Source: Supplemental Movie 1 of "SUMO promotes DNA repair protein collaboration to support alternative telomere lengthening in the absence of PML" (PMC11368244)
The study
The authors work with human cancer cells that maintain telomeres by ALT (alternative lengthening of telomeres), a pathway without telomerase. They use U2OS cells with PML knocked out, which lack PML bodies, and test what the protein modifier SUMO and DNA repair proteins do at telomeres.

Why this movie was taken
It is part of the experiments with telomere-specific DNA breaks. A live PML-knockout U2OS cell expresses mCherry-TRF1-FokI, in which the telomere protein TRF1 carries the DNA-cutting nuclease FokI to telomeres. 4-OHT, which lets the fusion enter the nucleus, was added after the first time point. There is one panel; magenta is the mCherry fusion, and bright spots in the nucleus mark telomeres. Stacks had 0.5 µm steps over 8 µm, probably shown as maximum projections. There are 30 frames about 5 min apart; the printed clock runs from 0 to 149.20 min. Scale bar 5 µm. A white box marks a region the authors chose.

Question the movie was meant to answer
How do telomeres behave over time when DNA breaks are induced at them in cells without PML?

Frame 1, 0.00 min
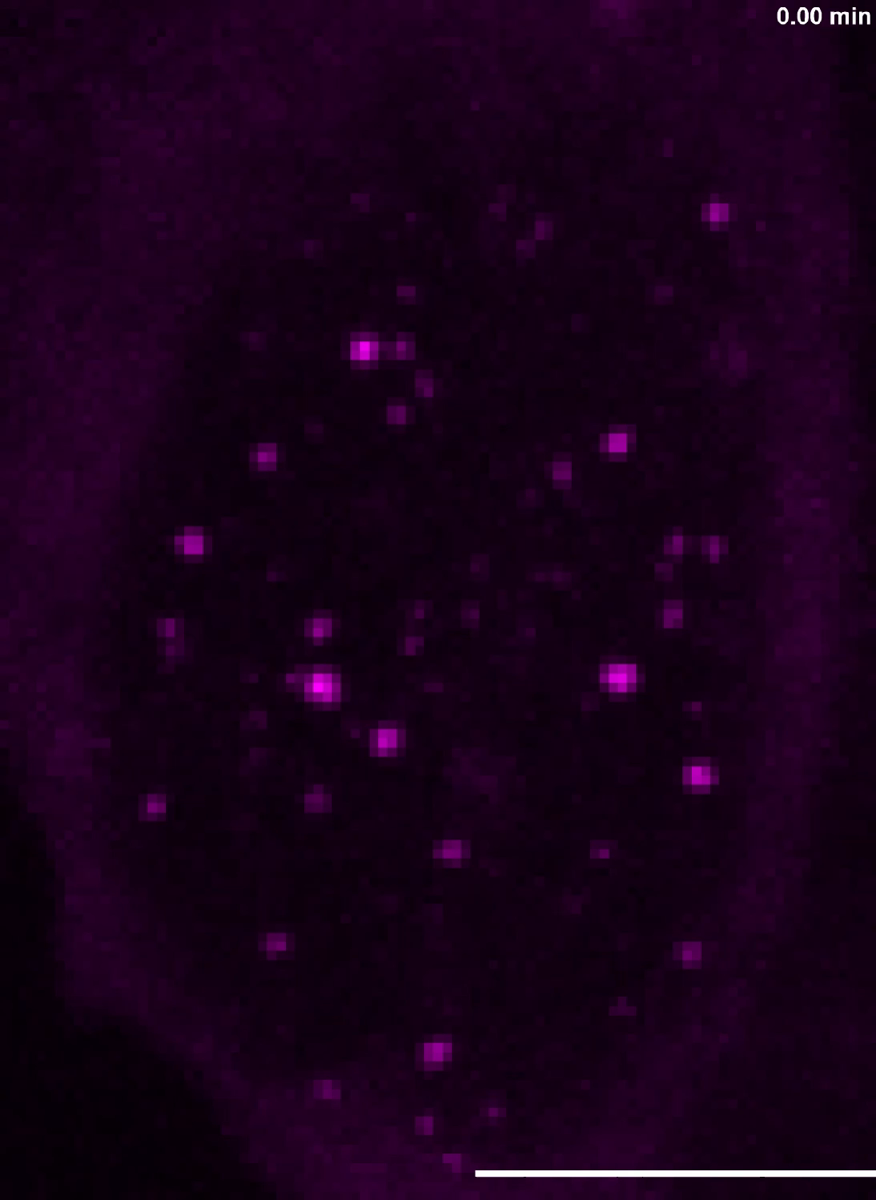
This U2OS cell has no telomerase and maintains its telomeres by ALT, in which a broken or stressed chromosome end copies telomeric repeats from another by homology-directed repair. In ALT cells, some telomeres normally gather in PML bodies with SUMO-modified and repair proteins; this cell lacks PML, so any gathering must rely on something else. The experiment will cut the telomeres: TRF1 binds the double-stranded TTAGGG repeats and brings in FokI, which cuts when two nuclease domains pair. 4-OHT controls how much fusion enters the nucleus.

Before 4-OHT, much of the fusion is still held in the cytoplasm, seen as a diffuse haze around a darker oval nucleus. Some has already leaked in and bound telomeres, because a few dozen discrete foci stand out against almost empty nucleoplasm, so a low level of cutting may already have begun. The foci differ widely in brightness, as expected from the very uneven telomere lengths known in ALT cells, although a bright focus could also be several telomeres together. They are scattered through the nucleus, mostly singly, with a few close neighbours that the projection may only overlay. This is the baseline for judging whether damaged telomeres move, meet or cluster without PML.

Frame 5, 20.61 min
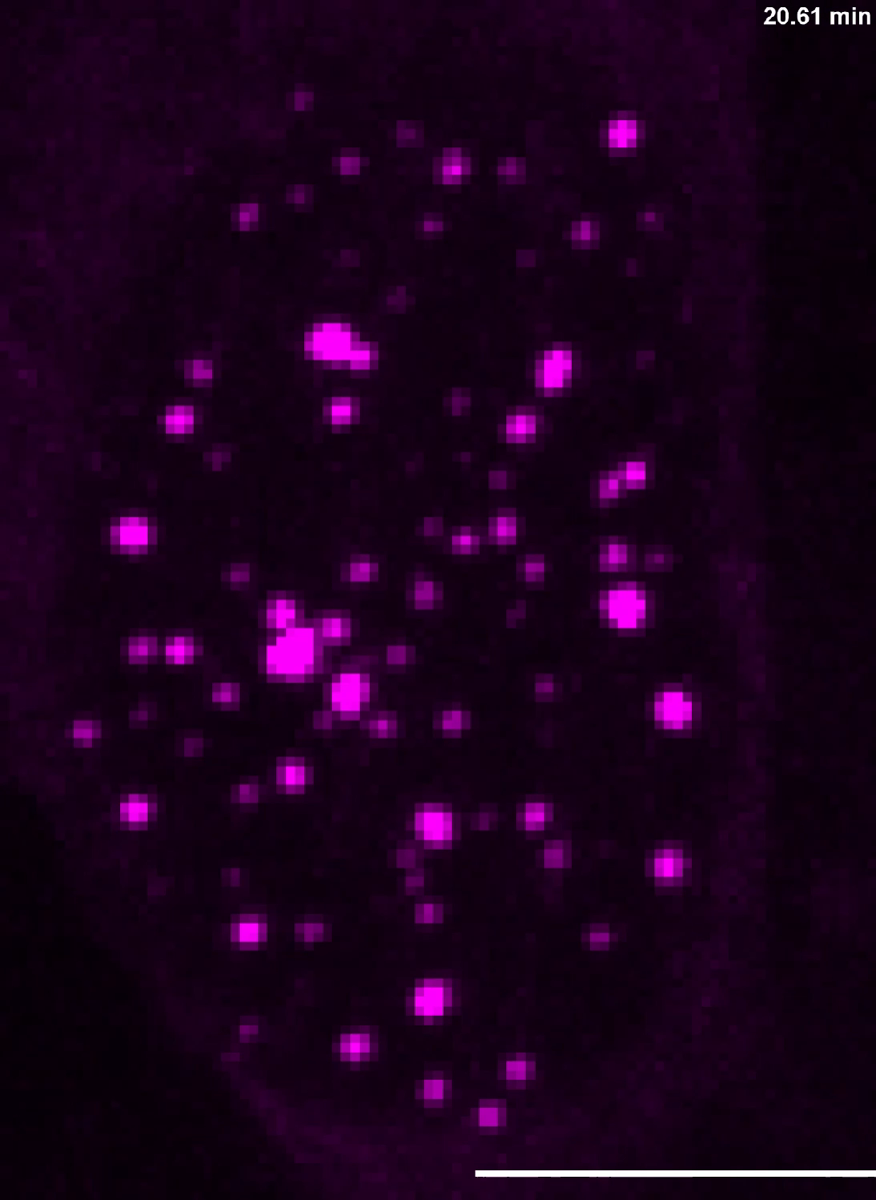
The fusion is entering the nucleus and loading onto telomeres, so FokI cutting has probably started in earnest, although no damage marker shows the breaks. Within about 5 min of 4-OHT the existing foci roughly double in brightness and faint ones emerge; by 20.61 min bright foci are more than three times as strong, although saturation hides part of the rise. The cytoplasmic haze has hardly thinned yet, so the telomeres have drawn on only a small part of the cytoplasmic pool, or it is still being refilled. The nucleoplasm stays dark, so TTAGGG repeats capture most of the incoming protein. The extra foci are therefore mostly telomeres becoming visible.

The whole nucleus also shifts, but some neighbours move relative to each other. In the upper group, one telomere joins the bright focus by about 10 min, and a second touches it by 20.61 min, an early sign that telomeres can associate without PML. Contact need not last: a pair near the nuclear edge looks joined at 10–15 min, then separates again. Projection overlap could mimic either event. Most telomeres remain apart, so widespread clustering has not occurred.

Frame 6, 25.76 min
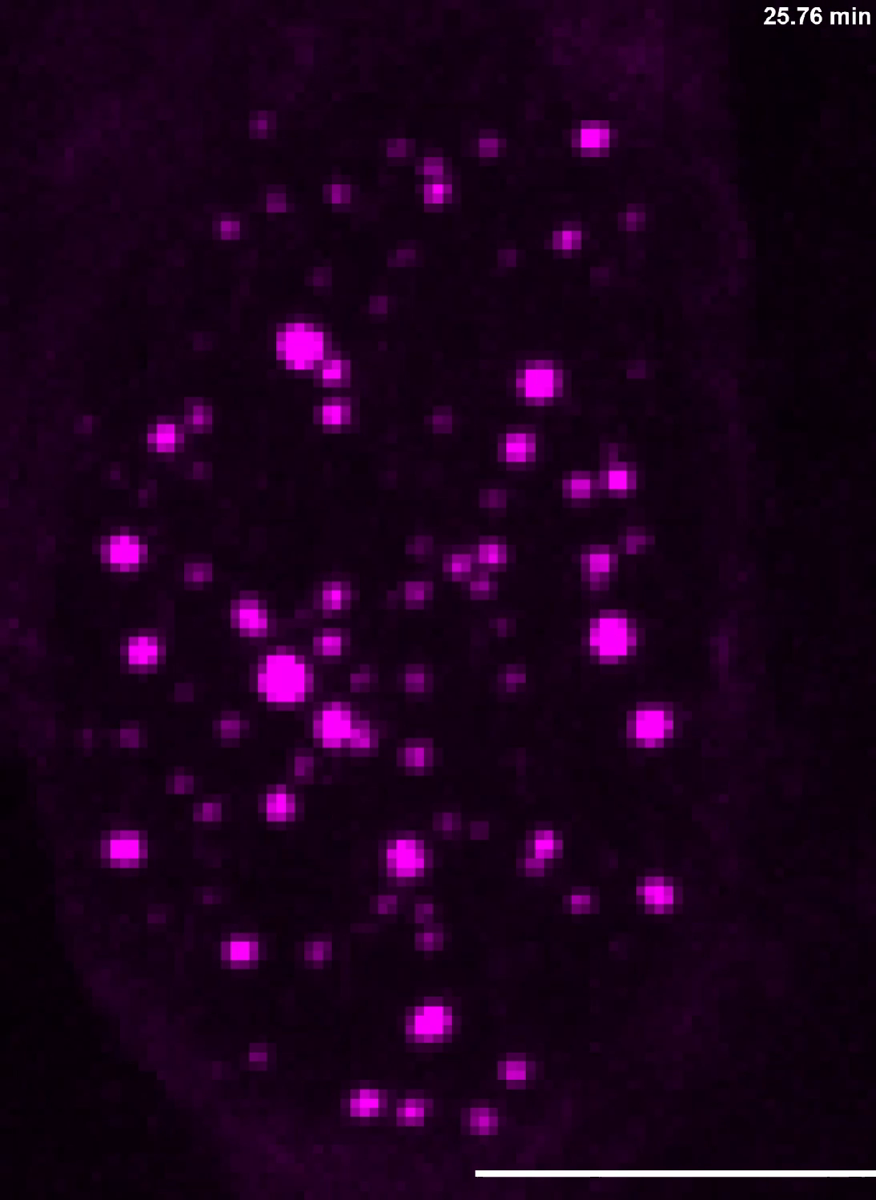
The telomeres are making and losing close contacts rather than collecting steadily into clusters. Near the nuclear edge, two telomeres about 0.45 µm apart are replaced by one round focus about as bright as both together. The loss of one telomere would not give that sum, and in a maximum projection neither would two telomeres stacked at well-separated depths, so this is a good candidate for a real joining. Just beside the largest focus, a small telomere closes in on another bright focus until their signals merge. Meanwhile, two mid-nuclear neighbours pull away from the largest focus, one opening from roughly 0.5 to 0.9 µm. In the upper group, the telomere that touched the bright focus has begun to slip away, so that contact now looks less secure.

These changes exceed the slight shift and deformation of the whole nucleus, because neighbours move in opposing directions. They fit local chromatin motion that lets ends meet by chance, with only some contacts held. In ALT cells, broken telomeres are known to move over micrometres in a RAD51- and Hop2-Mnd1-dependent homology search and to gather in clusters (PMC8619803); that may be starting here, but one interval cannot separate it from ordinary diffusion. Most telomeres remain separate.

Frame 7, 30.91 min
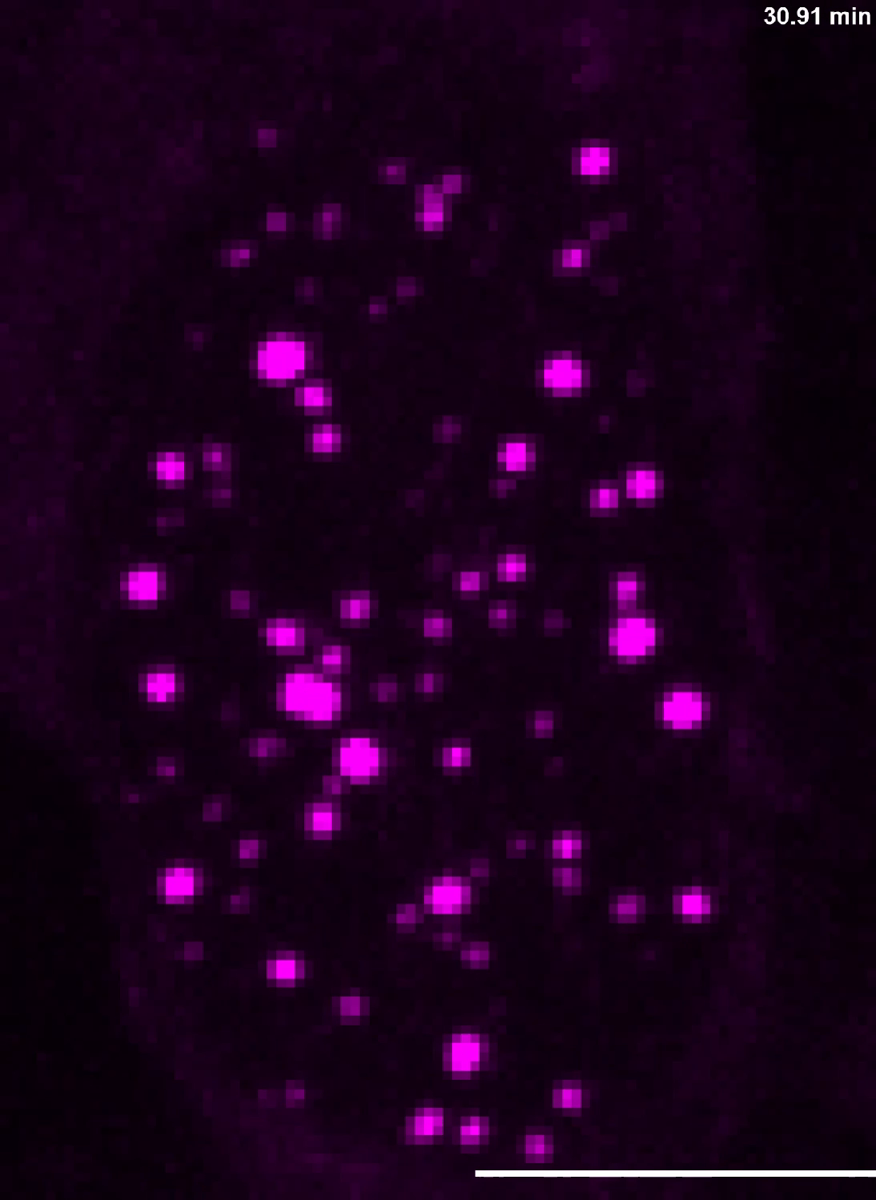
Telomeres keep sampling new partners, and some contacts now last beyond one interval, though most telomeres remain separate. The edge focus that replaced two telomeres stays single and round at the same combined brightness, which makes it the best candidate so far for a held contact. The small telomere that had just reached a bright mid-nuclear focus is now absorbed into one rounder focus, a second candidate. Near the upper end of the nucleus, a third telomere moves about 0.5 µm relative to its surroundings and reaches an existing pair; near one edge, two telomeres close from roughly 0.95 to 0.65 µm.

The largest focus becomes elongated, but no bright neighbour has clearly vanished into it. It may instead be several telomeres that were stacked in projection and are now becoming resolved. Elsewhere contacts loosen: the upper-group companion slips further from its bright partner, and a pair in the lower nucleus opens up.

The nucleus also turns and deforms, carrying its lower telomeres sideways together, so only changes between neighbours count. This mixture still suits local chromatin motion with selective retention, perhaps through homology-directed repair, but overlap in depth remains possible for most contacts.

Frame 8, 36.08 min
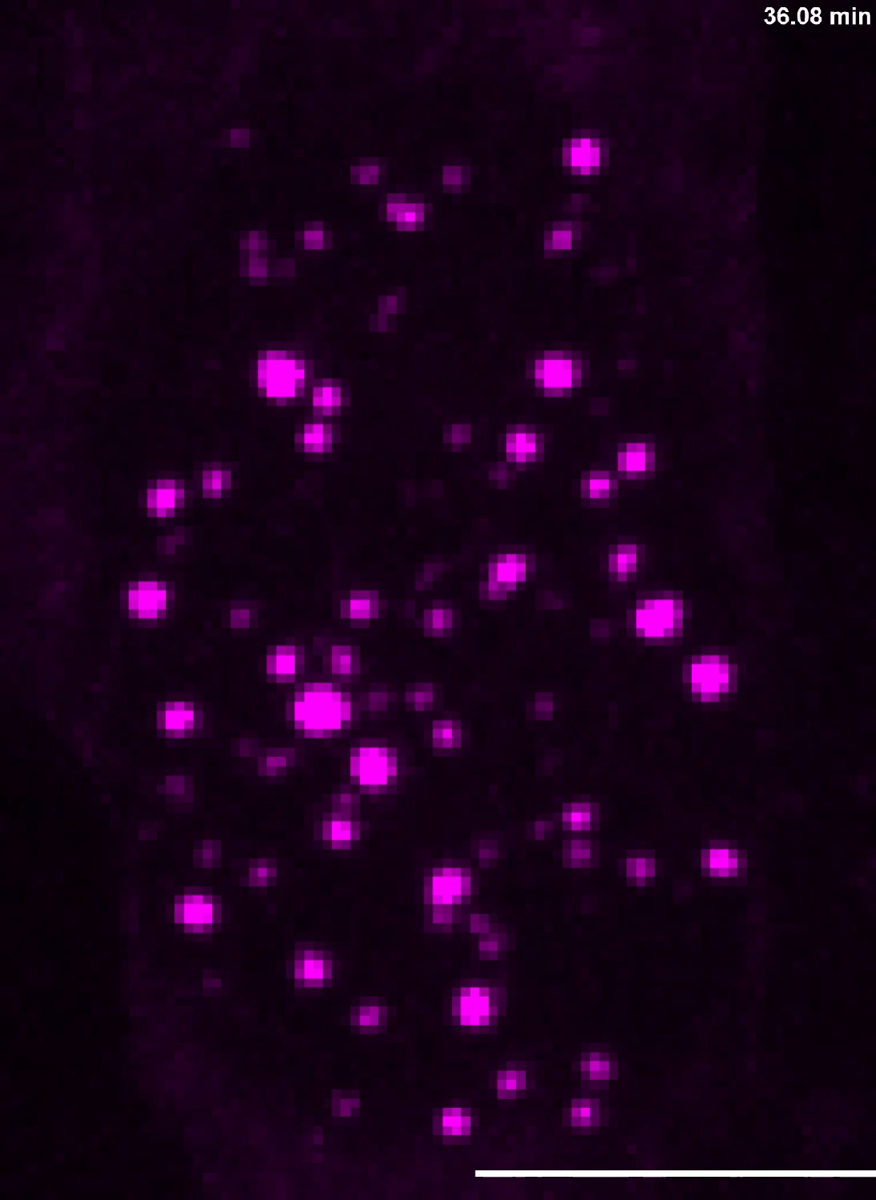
The telomeres continue to exchange partners, but a few contacts now look durable. The edge focus that replaced two telomeres by 25.76 min is still single at its combined brightness after three time points. In the middle of the nucleus, neighbouring telomeres become one elongated focus, its members now about 0.3 µm apart; its brightness is close to the sum of the two main members, so they have probably met rather than one having faded. In the lower nucleus, a small telomere moves in against a bright one. Other contacts fail: the third telomere that had reached the upper pair is now about 0.75 µm away, and near one edge a small telomere parts from its bright neighbour (about 0.65 to 0.85 µm).

The largest focus is compact again, so its earlier elongation was probably members shifting within it or in projection, not the start of dispersal.

The whole nucleus rotates, carrying opposite edges in opposite directions, so most displacement is not telomere mobility. The remaining motion still fits chance encounters in chromatin. Repair proteins or SUMO may stabilise a few, but neither is labelled, and depth overlap can still mimic the shorter contacts.

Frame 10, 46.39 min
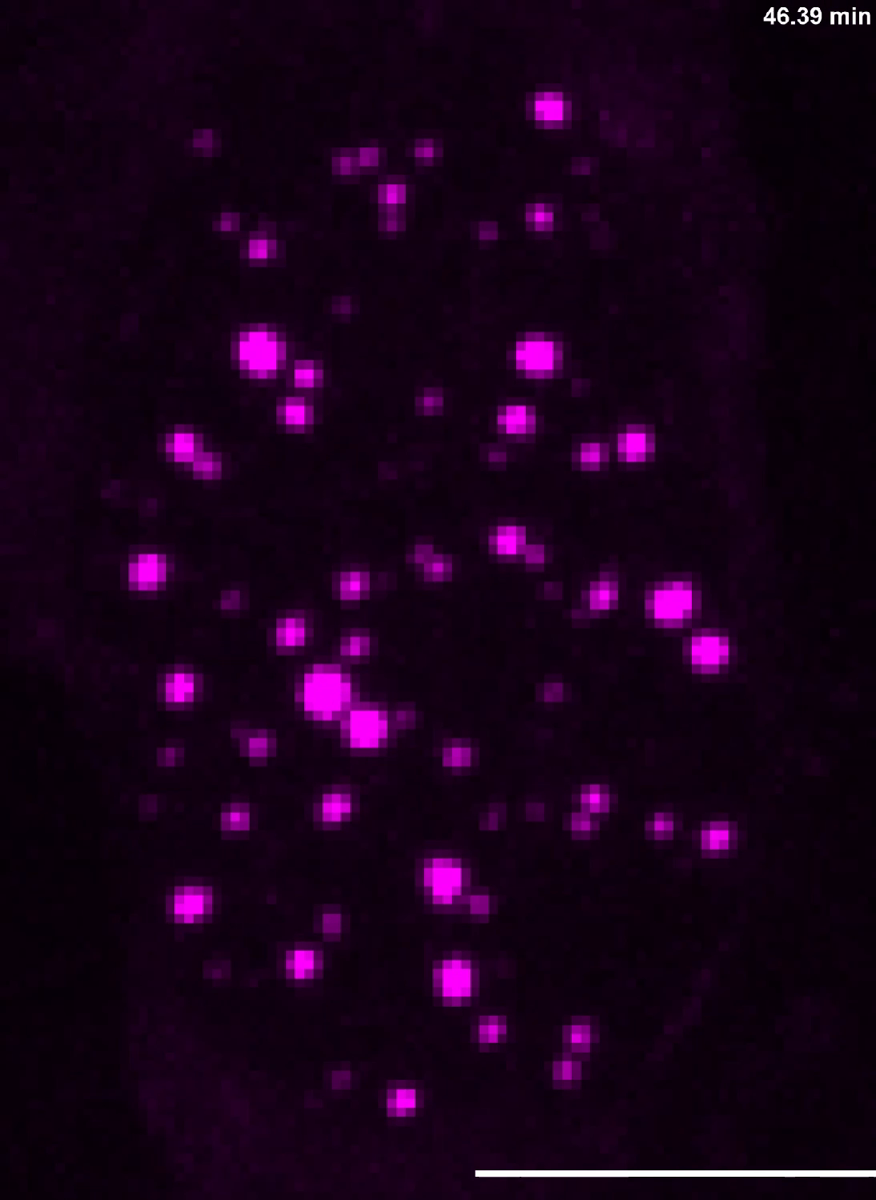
Telomeres make more close approaches than separations over these 10 min, and some contacts now persist. The elongated mid-nuclear focus rounds up and keeps most of its combined brightness, so its two main members stay together; a third telomere then appears on its other side, either loosely tethered or passing. In the upper nucleus, two small telomeres that were resolved at 41 min form one focus of about their summed brightness at 46 min, with another close by. The largest focus and its bright lower neighbour close from about 1.0 to 0.8 µm by 41 min and still touch at 46 min, so two large telomeres, or existing clusters, may be starting to associate. Pairs at opposite nuclear edges also draw together (roughly 0.7 to 0.4 and 1.0 to 0.75 µm). The nucleus does not shrink overall, so compression is unlikely.

Contacts remain reversible: the elongated upper focus resolves into two, and two telomeres near the bottom separate from about 0.9 to 1.4 µm.

Repair-linked tethering of chance encounters probably favours some pairs, but most telomeres remain separate, and PML cannot be responsible.

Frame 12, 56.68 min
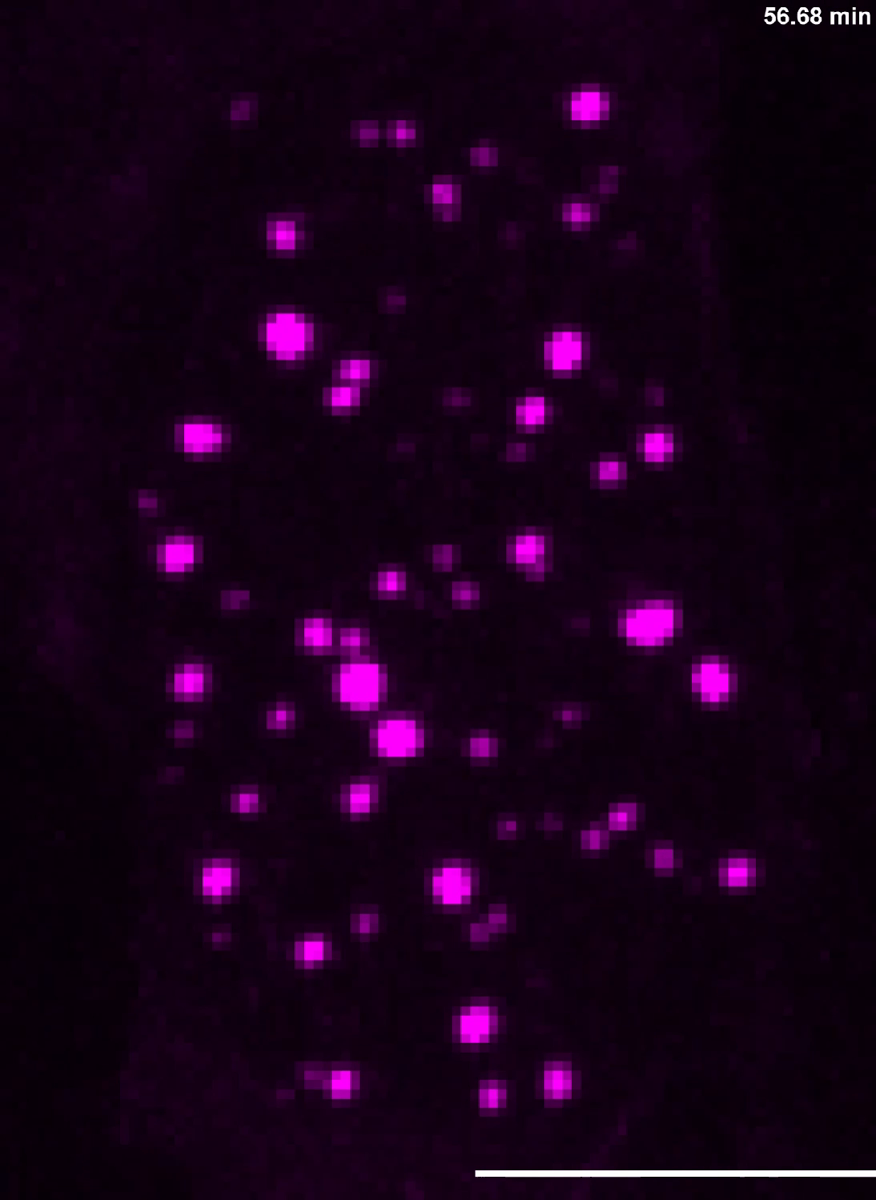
The telomeres now form several joined foci that last or develop across successive time points, so selective retention looks more likely than at any earlier stage. The clearest case is toward one nuclear edge: a telomere about 0.9 µm from a bright focus reaches it within 5 min, forms a lopsided doublet, then becomes part of one larger oval focus. That focus meanwhile parts from its other bright neighbour (about 0.75 to 1.1 µm), so the contact is selective, not local compression. Pairs near the opposite edge, in the upper nucleus and near the bottom also go from two resolved foci to one each. The bottom focus is about as bright as its two members together, and the upper one, formed from two small telomeres at 46 min, brightens as it takes in a third. Such sums argue against a telomere simply fading from view.

Exchange continues. A mid-nuclear pair opens to about 0.55 µm, and two bright lower telomeres separate from 1.25 to 1.75 µm. The largest focus and its neighbour loosen slightly to about 0.85 µm, which gives no support to stable association.

Homology-directed repair at cut ends could hold such contacts without PML, but neither repair nor pairing is labelled, and most telomeres remain apart.

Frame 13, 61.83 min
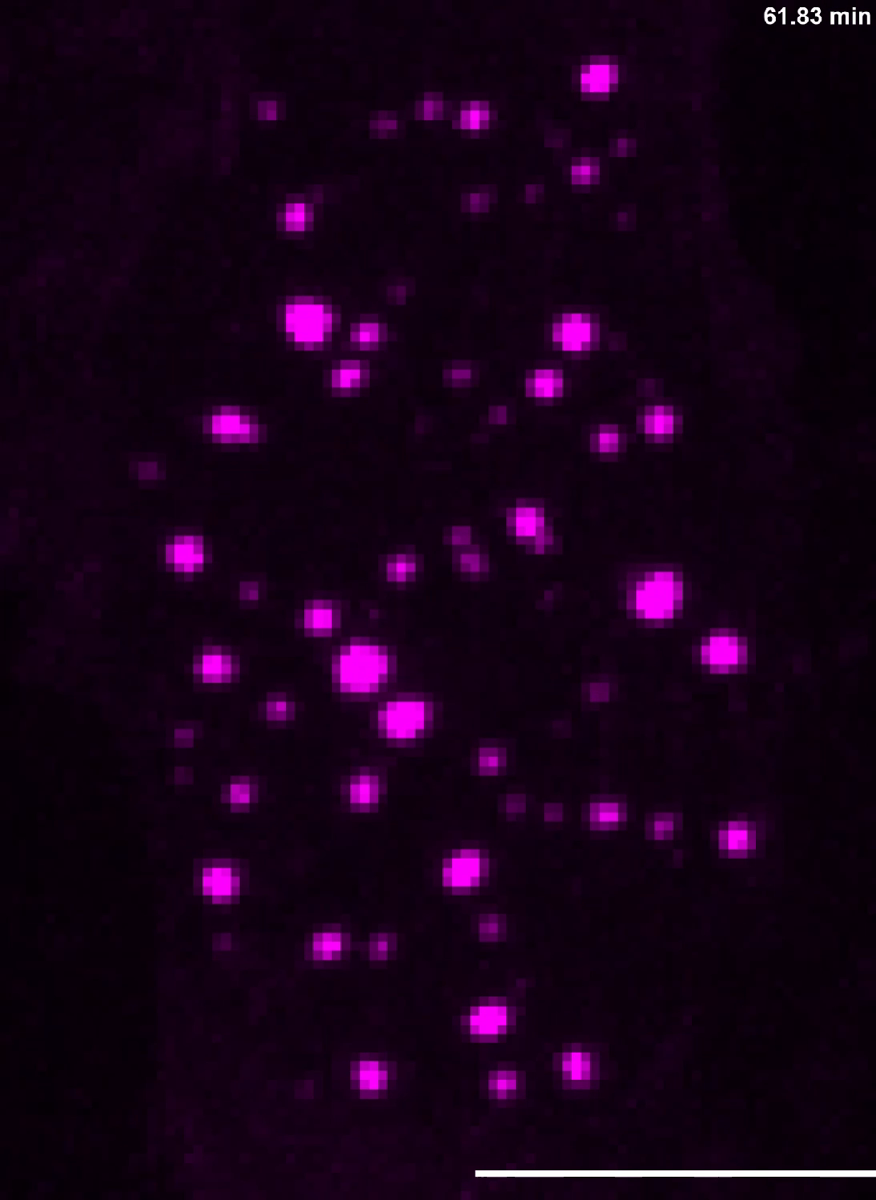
The telomeres add several small joins, while the best earlier contacts hold. The focus near one nuclear edge that had taken in its neighbour becomes rounder and stays about 1.05 µm from its other bright neighbour. That fits a retained association settling into a more compact cluster, although rotation in depth could also round it. The joined foci in the upper nucleus and near the bottom stay single at their combined brightness.

Near the top of the nucleus, two telomeres about 0.7 µm apart are replaced by one focus nearly as bright as both, a probable new joining. A small telomere beside the largest focus, about 0.55 µm away, is no longer separate and has probably met it or a neighbour. Two dim pairs in the lower nucleus each become one focus, and a mid-nuclear pair closes from about 0.55 to 0.35 µm. The largest focus and its bright neighbour stay roughly 0.85 µm apart, so two big foci can remain close without merging.

Other contacts loosen: the two small telomeres beside the large upper focus open from about 0.35 to 0.6 µm, and a merged focus at the opposite edge remains stretched sideways, so that earlier join is less secure. Chance encounters with selective retention still fit, probably helped by break repair without PML. The new joins need later frames to exclude depth overlap.

